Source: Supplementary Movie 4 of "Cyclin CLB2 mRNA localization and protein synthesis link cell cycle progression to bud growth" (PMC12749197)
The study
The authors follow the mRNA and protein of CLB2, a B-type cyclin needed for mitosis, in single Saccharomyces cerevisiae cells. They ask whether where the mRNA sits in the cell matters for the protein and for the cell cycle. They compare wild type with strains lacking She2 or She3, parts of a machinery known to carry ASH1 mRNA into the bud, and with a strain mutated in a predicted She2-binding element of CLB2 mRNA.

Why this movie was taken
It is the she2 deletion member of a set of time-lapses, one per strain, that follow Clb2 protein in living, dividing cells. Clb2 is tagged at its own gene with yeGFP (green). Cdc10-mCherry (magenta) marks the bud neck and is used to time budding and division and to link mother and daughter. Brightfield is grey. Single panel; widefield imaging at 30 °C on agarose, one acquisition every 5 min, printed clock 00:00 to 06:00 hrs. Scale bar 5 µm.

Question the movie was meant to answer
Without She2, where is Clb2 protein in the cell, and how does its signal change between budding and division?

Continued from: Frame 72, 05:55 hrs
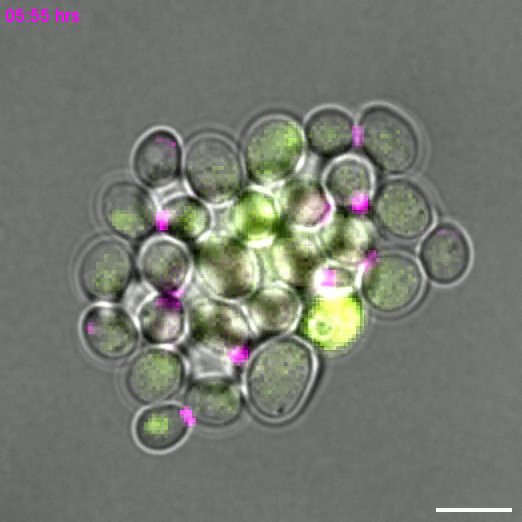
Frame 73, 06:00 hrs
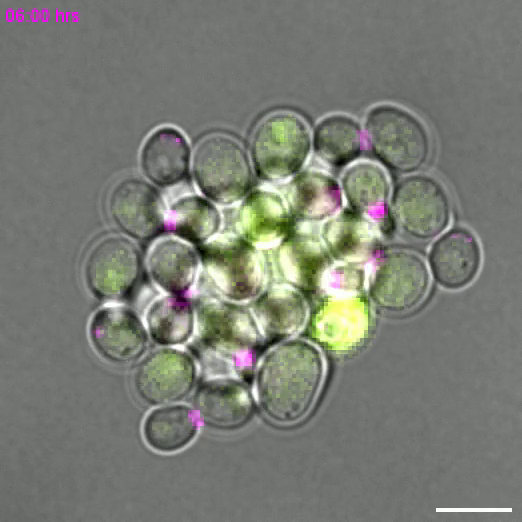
Without She2, the upper-left mother's first daughter and the lower-edge cell probably complete mitotic exit. The first daughter's patch and her bud's focus fall together to low, diffuse signal within five minutes of apparent nuclear separation, as APC/C-driven destruction of Clb2 would produce. The lower-edge bud loses its bright focus about five minutes after its mother dimmed, so clearance there is brief but staggered. Both Cdc10 collars remain compact, while the upper-right and right-hand ones, in cells that lost Clb2 earlier, are fainter or more spread.

The top cell draws her Clb2 into a compact focus at the side facing away from the colony, repeating her last anaphase-like pattern. Her bud is not seen; the bright round cell below her grew from a central cell's Cdc10 site from 04:50, and much of its glow is out-of-focus brightfield light. The far-left cell begins gathering Clb2 on one side.

Across six hours, Clb2 rises, concentrates and disappears with each bud cycle, so She2 is not essential for these steps. Smaller changes in amount or timing need measurement against wild type.

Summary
Each yeast cell places a septin collar, reported by Cdc10, at a new bud site, then builds up the cyclin Clb2 to drive mitosis and destroys it to divide. From other work, Clb2 acts with Cdk1, mainly in the nucleus, and APC/C targets it for destruction. Two mother–bud pairs grew into a crowded colony over six hours without She2. The first pair lost its Clb2 patch by 00:10 and separated by about 00:25. Most followed cycles ran in the same order: Cdc10 gathered, a nearly Clb2-free bud grew, Clb2 rose and concentrated toward the neck, signal appeared on both sides, and both dimmed. The older mother's Clb2 peaked about hourly (around 01:00, 02:00, 03:00, 04:05 and 05:15). Cdc10 usually weakened or spread soon after Clb2 fell, in one pair resolving into two bands, and daughters swung away about 20–25 minutes after the fall. One mother probably died between 05:25 and 05:30, and her later brightness is probably autofluorescence.

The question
Without She2, Clb2 is low and diffuse in early-budded cells. It then rises in the mother, usually concentrating beside the neck while the bud stays dark. It enters the bud around apparent anaphase and falls on both sides, usually within 5–10 minutes, before separation. The right-edge pair shows this best: mother focus at 05:00, signal in both at 05:20–05:25, low by 05:35 and still low at 06:00. The older mother repeats it at 03:00–03:20.

The movie answers partly. The sequence is clear, and the paper's wild-type movie shows the same order by eye, with Clb2 beside the neck in the mother before it appears in the bud. Nuclear location is inferred without a DNA marker. Focus, glare and one colony per strain prevent judging subtle changes in amount or timing, and mRNA is unseen.

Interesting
First, mother and bud sometimes clear Clb2 at different times. The bud kept it longer at 02:10 and 05:55, the mother at 03:10. A bud also outlasts its mother in the wild-type movie (01:10–01:15 there), so this probably does not depend on She2. APC/C activation may vary between divided nuclei, but focus could explain this. Confidence is low; 3D imaging every 30–60 seconds with a nuclear marker and a stable nuclear protein as control would test it.

Second, newborn G1 length varied widely. One daughter budded about 40 minutes after her mother's Clb2 fell (01:10–01:50), an earlier daughter took about two hours (to 02:15), and the lower-edge daughter about two and a half (02:35–05:05). Birth size may matter, as may Ash1, which with Ace2 raises the size daughters need for Start (PMC2756959) and is normally concentrated there through She2. The difference is fairly certain, its cause is not. Measuring size and Whi5 exit in wild type, she2Δ and she2Δ ash1Δ would help.

Third, one mother probably died about 20 minutes after her Clb2 fell. Wall rupture at separation or light damage are possible. Death is likely, its cause unknown; viability dye, lower light and matched wild type would test these.

